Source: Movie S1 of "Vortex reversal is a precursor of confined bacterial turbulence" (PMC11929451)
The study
The authors confine concentrated Bacillus subtilis (strain 1085) in microscopic wells of different radii and study how confinement affects collective swimming, using experiments, simulations and theory.

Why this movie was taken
It shows the raw whole field of view, so that many wells are recorded at once under the same conditions. About 400 isolated wells (dark discs), 30 µm deep, are patterned in PDMS, between two thin membranes that let oxygen in. Designed radii run from about 44 to 51 µm in 0.5 µm steps; wells of the same radius are arranged vertically and radius increases from left to right. No fluorescent marker is mentioned; greyscale, inverted microscope, 10× objective. Field 2.1 mm × 2.1 mm, resolution lowered. Recorded at 50 fps; the first 20 s are shown at twice real speed (about 0.08 s per movie frame, inferred).

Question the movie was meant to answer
How do the bacteria move inside the wells, and does the motion differ with well radius or over time?

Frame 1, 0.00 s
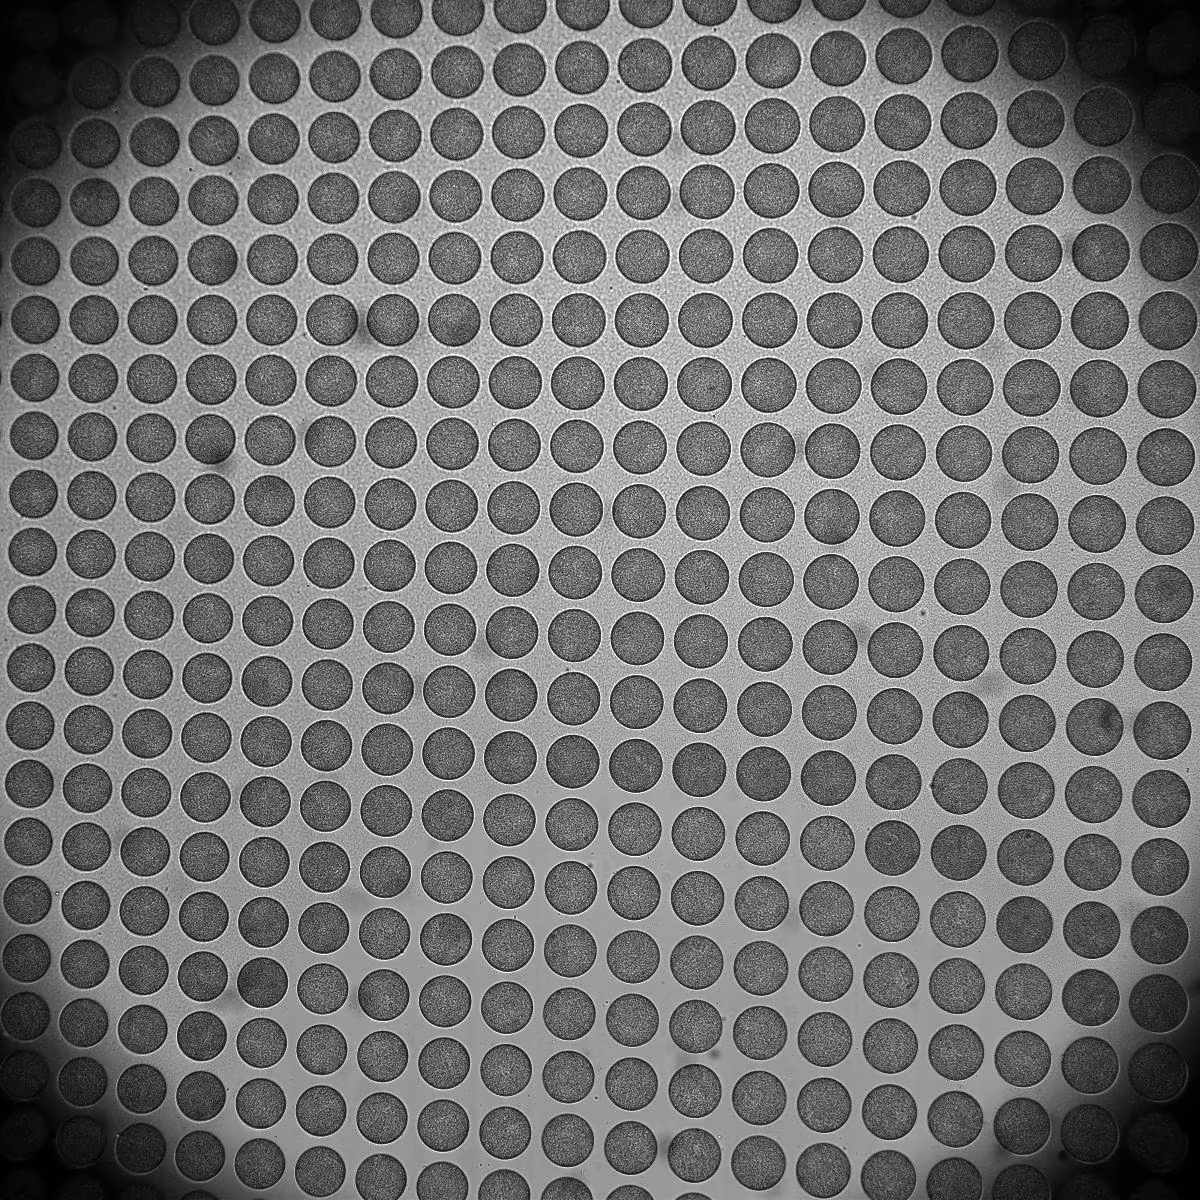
Each well holds an isolated, crowded population of *Bacillus subtilis*, rod-shaped swimmers a few micrometres long. Rotary motors, powered by the ion gradient across each cell's membrane, turn bundles of helical flagella and push the cell forward. Respiration maintains that gradient, so the oxygen entering through the thin membranes matters: packed cells would otherwise exhaust their supply quickly and slow down. At high density, rods align through collisions and are carried by the flows their neighbours generate. In other work on dense *B. subtilis*, this produces swirling, turbulence-like motion in open suspensions, whereas sufficiently tight circular confinement organises the cells into a single vortex. The graded radii test how far the wall can impose such order, and whether the resulting motion is steady or changes with time.

At this moment the populations look dense and well mixed. Fine cellular grain fills the wells up to their walls, with no obvious clumps or cell-free zones, and looks similar in small and large wells. The PDMS between wells lacks this dense grain, consistent with separate populations. A few wells are darker, possibly from higher cell density or out-of-focus material. Individual cells are not resolved, and one still frame cannot reveal swimming speed, rotation direction or vortex number.

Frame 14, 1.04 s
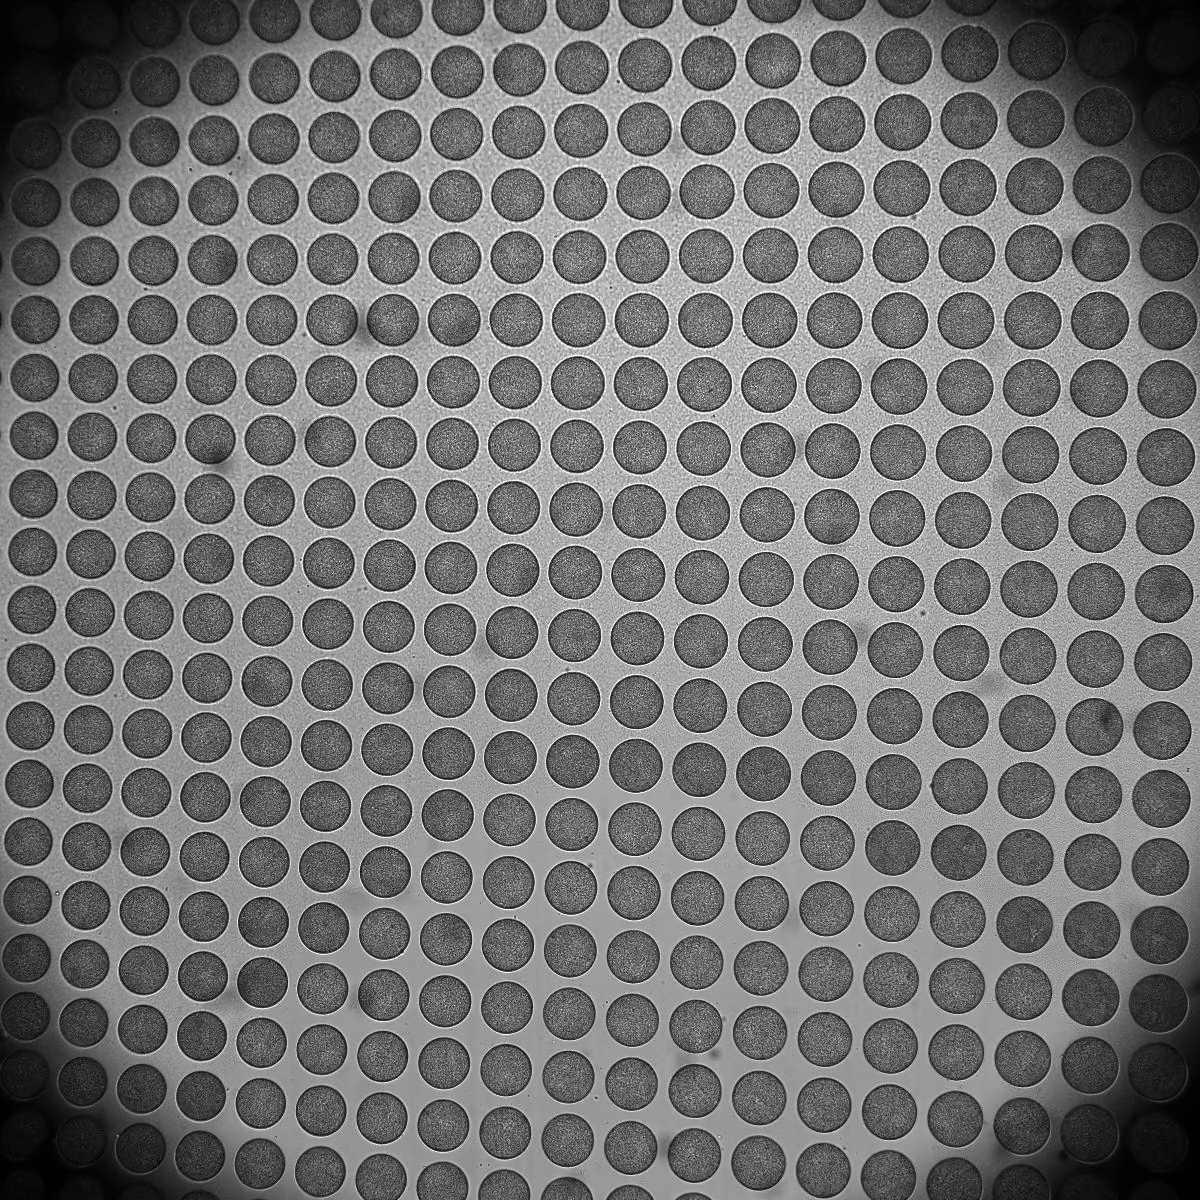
The bacteria already swim collectively in most wells. Frame to frame, the fine grain shifts together around the well, mostly at about 5–15 µm/s, and vanishes as a pattern within a few tenths of a second as cells change places. About two thirds of the wells circulate clockwise and one third counterclockwise, with no clear sorting between neighbours, as expected if each sealed population chooses its own sense. The clockwise excess is unexplained; a small chiral bias from flagellar rotation is one guess.

Radius already matters. Net rotation in the largest third of wells is only about 60% of that in the smallest third, probably because larger wells leave room for several swirls whose rotations partly cancel. The same strain swims collectively at 50–60 µm/s in another geometry [PMC6203773], so averaging over depth and friction at the two membranes may lower the values here.

Density stays even, because packed cells exchange places rather than pile up. Dark patches straddling well edges and PDMS are probably out-of-focus material.

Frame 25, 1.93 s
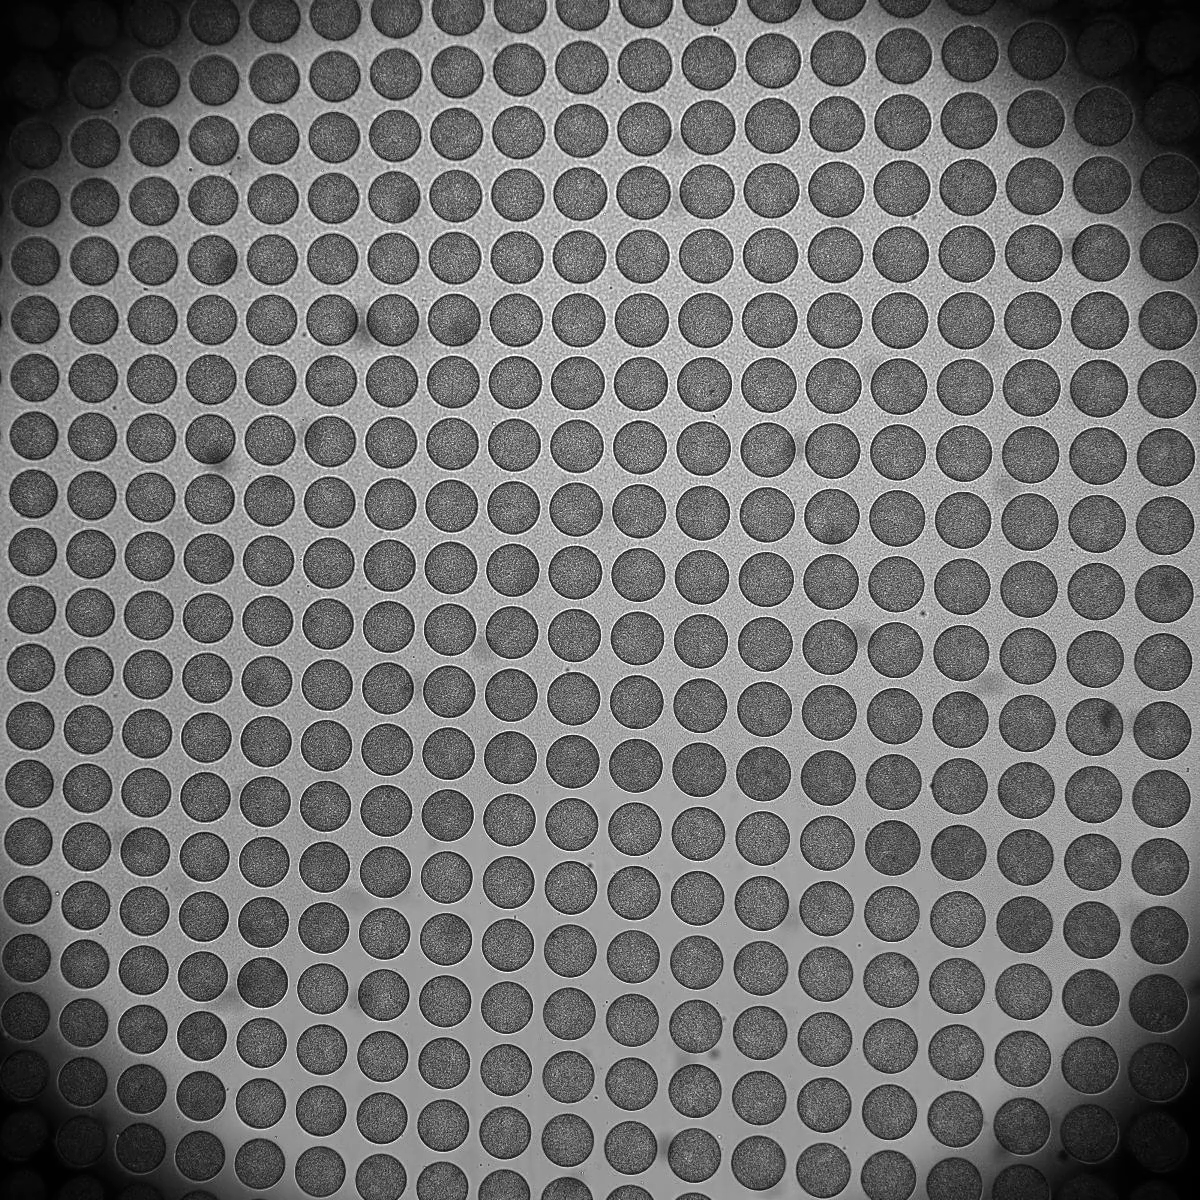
The swimmers keep the circulation they had: roughly nine wells in ten still turn in the same sense as in the previous second, in wells of every radius. A collective flow that outlasts the roughly 1 s typical of bacterial swirls [PMC6203773] suggests that the circular wall stabilises it, by guiding aligned cells back onto the same path.

The circulation does not sort cells toward wall or centre strongly enough to see, so density stays even. Oxygen may help explain this. *B. subtilis* swims toward oxygen in other work, but here oxygen enters from above and below, so any gradient would run mainly along the viewing direction. It may also be shallow: oxygen crosses half the 30 µm depth in roughly 0.1 s, whereas dense cells probably take seconds to exhaust it.

The same few wells stay darker than their neighbours, consistent with isolated populations that do not exchange cells, although out-of-focus material could contribute.

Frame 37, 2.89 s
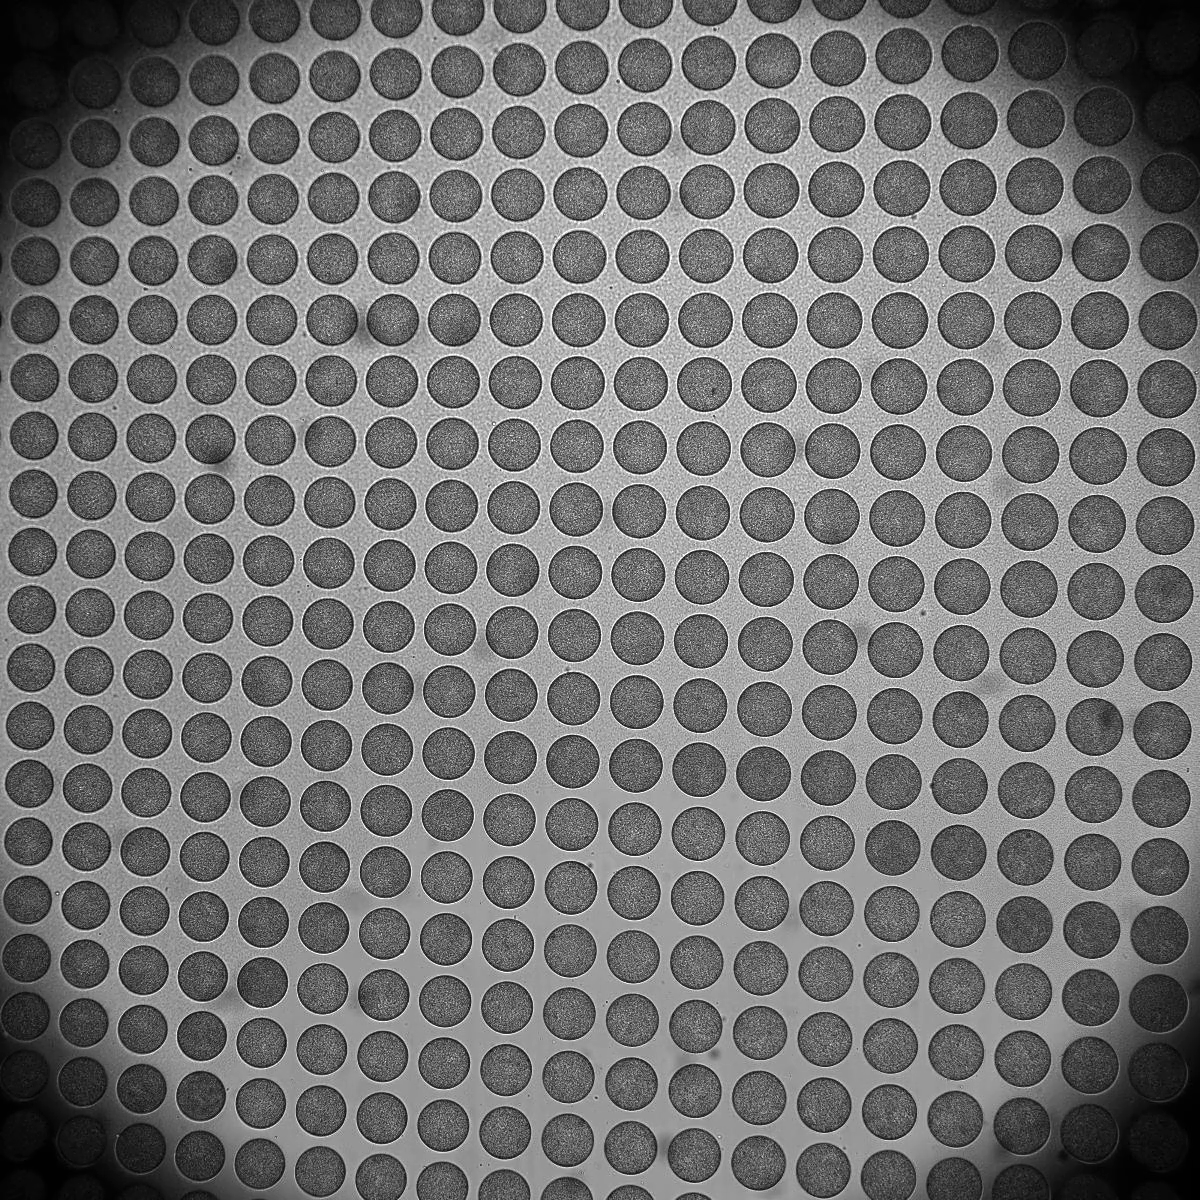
Most populations keep circulating in their earlier sense, but steadiness now begins to differ with radius. About 15 of 75 of the largest wells have a net sense opposite to that of the previous second, against about 6 of 75 of the smallest. Several of the large wells have weak net rotation, so a small fluctuation can tip its sign. That fits a weaker hold of the wall on swimmers farther from it.

A small dark speck in one mid-sized well offers an independent tracer. It moves only about 3 µm in this second, although the bacteria around it circulate counterclockwise at roughly 9 µm/s. The speck probably lies close to a membrane, where friction slows the fluid, or is partly stuck, so its slowness does not mean the cells are still.

Cells still fill every well evenly and the darker wells stay darker, as continuous mixing within closed wells would give.

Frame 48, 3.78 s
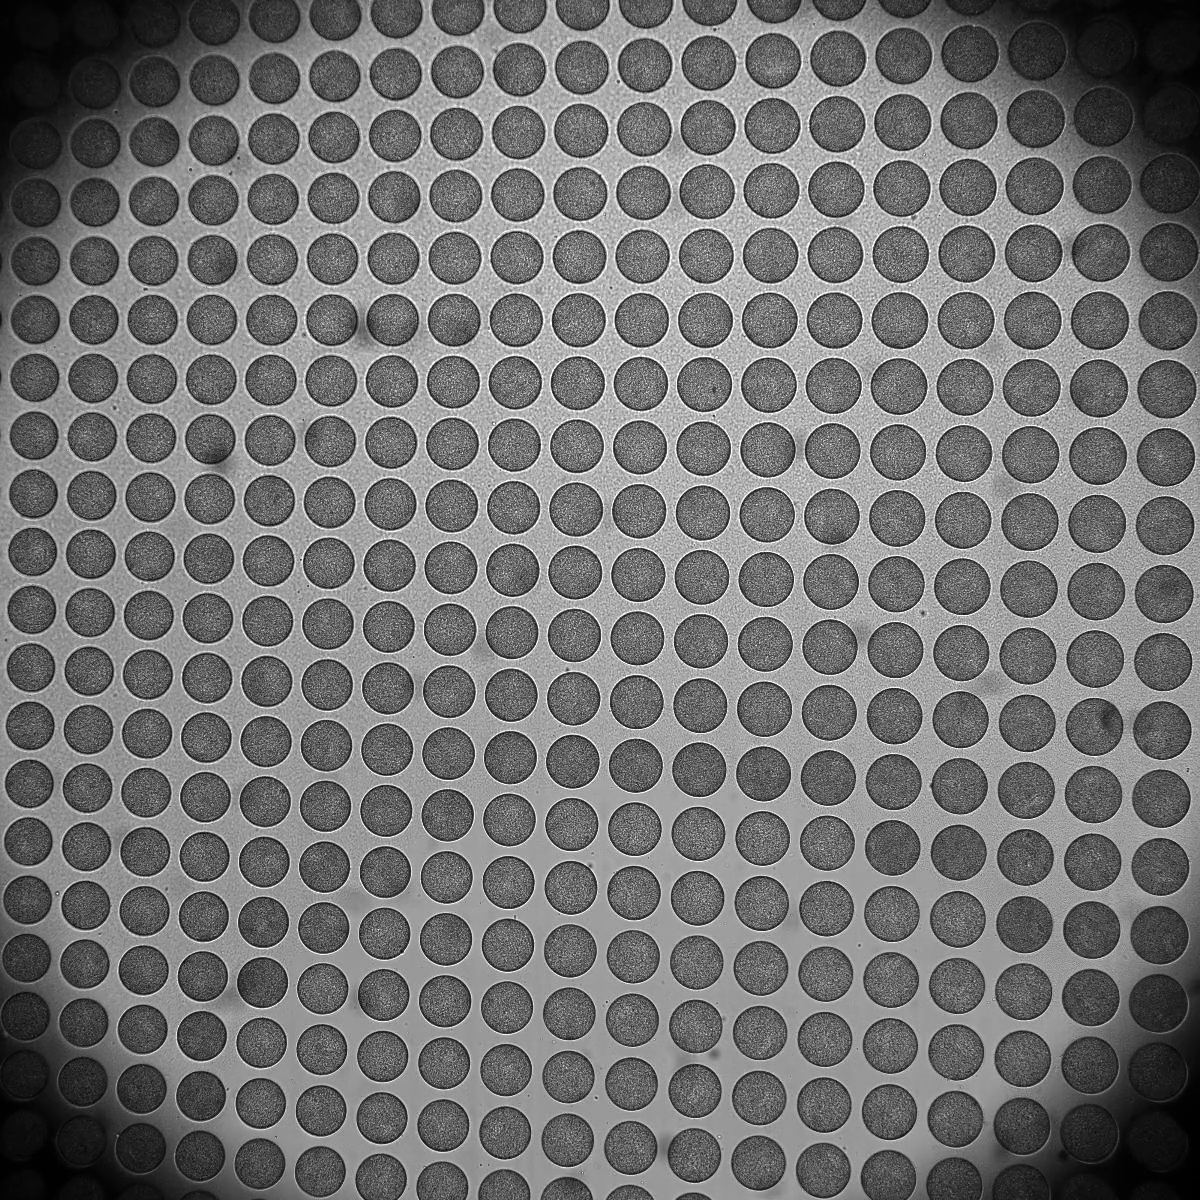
The wall brakes the swimmers' common flow. In wells with strong circulation, cells move fastest around a ring at about two thirds of the radius; the motion falls off toward the centre, as in any vortex, and almost vanishes within a few micrometres of the wall. Fluid cannot slip along the PDMS, and rods touching it rub against a still surface. No counter-rotating edge layer appears. In other work on confined *B. subtilis*, rods at the boundary can swim against the interior circulation in a thin layer, but a layer about one cell thick would be lost at this resolution.

About nine wells in ten keep their earlier sense, and the smallest wells again turn most coherently. In the mid-sized well with the speck, the bacteria still circulate counterclockwise at about 9 µm/s. The speck creeps only 2–3 µm, but now in that same sense.

Density stays even at every radius, as expected when cells turn around together without piling up.

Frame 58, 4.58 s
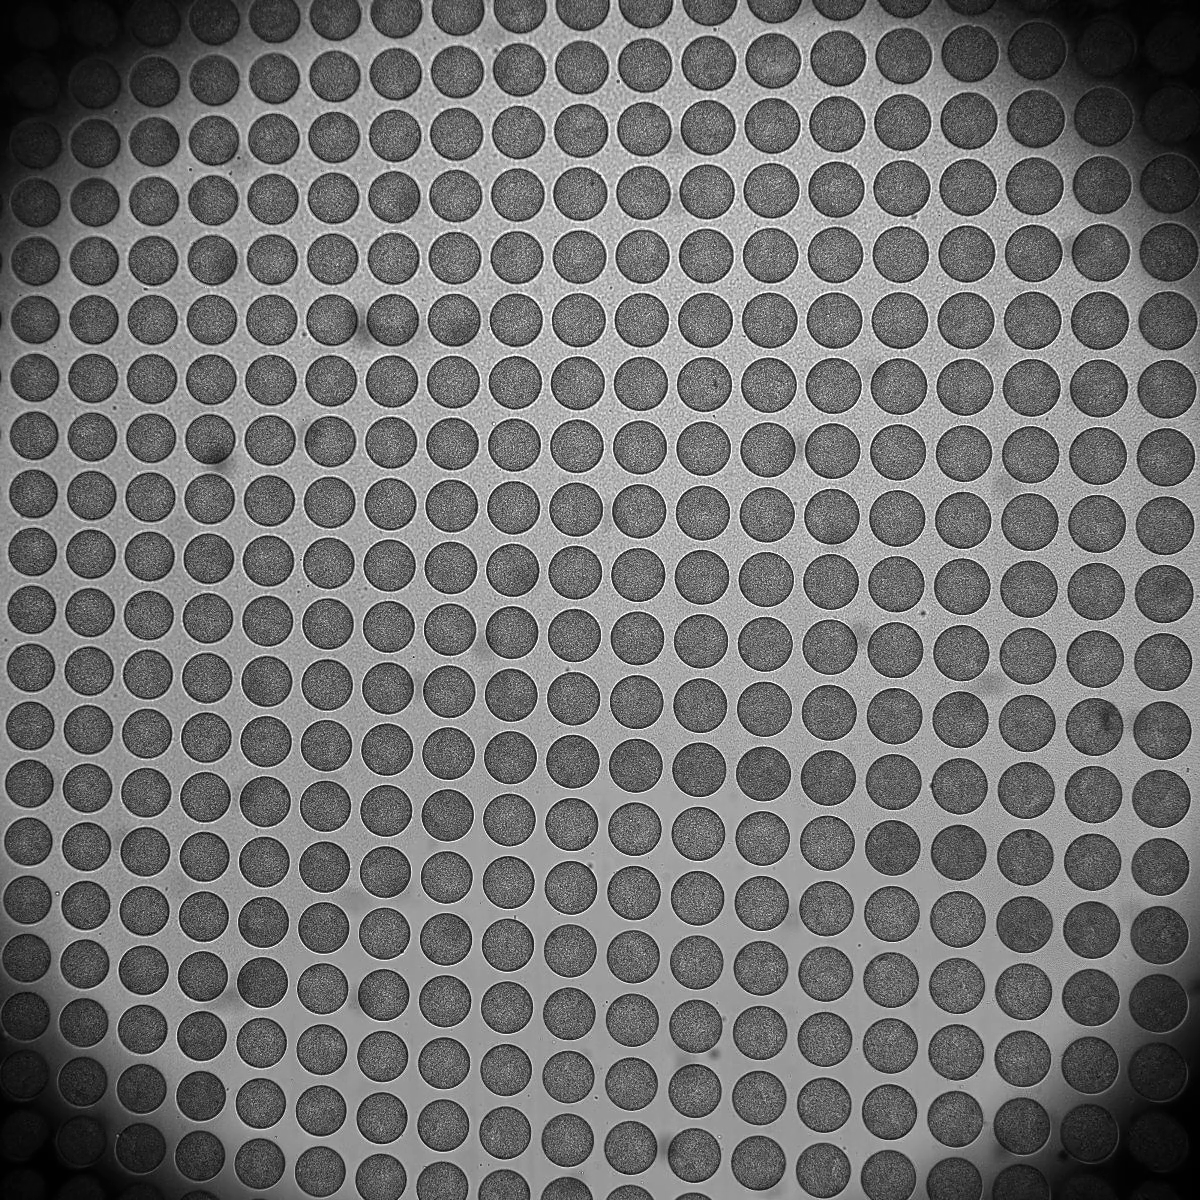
The bacteria in the mid-sized well now carry the speck along. It moves about 9 µm counterclockwise in 0.8 s, at about 12 µm/s, staying roughly 19 µm from the centre. The grain around it circulates the same way, faster than at any earlier moment, so the speck is following the well-wide vortex rather than being jostled alone. Flagella push fluid backward as cell bodies move forward, so aligned neighbours can drive coherent streams that drag passive material. The speck may have come free of a membrane, or the stronger flow may simply move it more.

None of the other wells shows a clear change of sense in this interval. A full turn of a vortex at these speeds takes several seconds, so the populations have completed only about one turn or less, yet most have held their direction throughout.

The same wells stay darker. If they hold more cells, filling probably set that, since *B. subtilis* needs tens of minutes to divide.

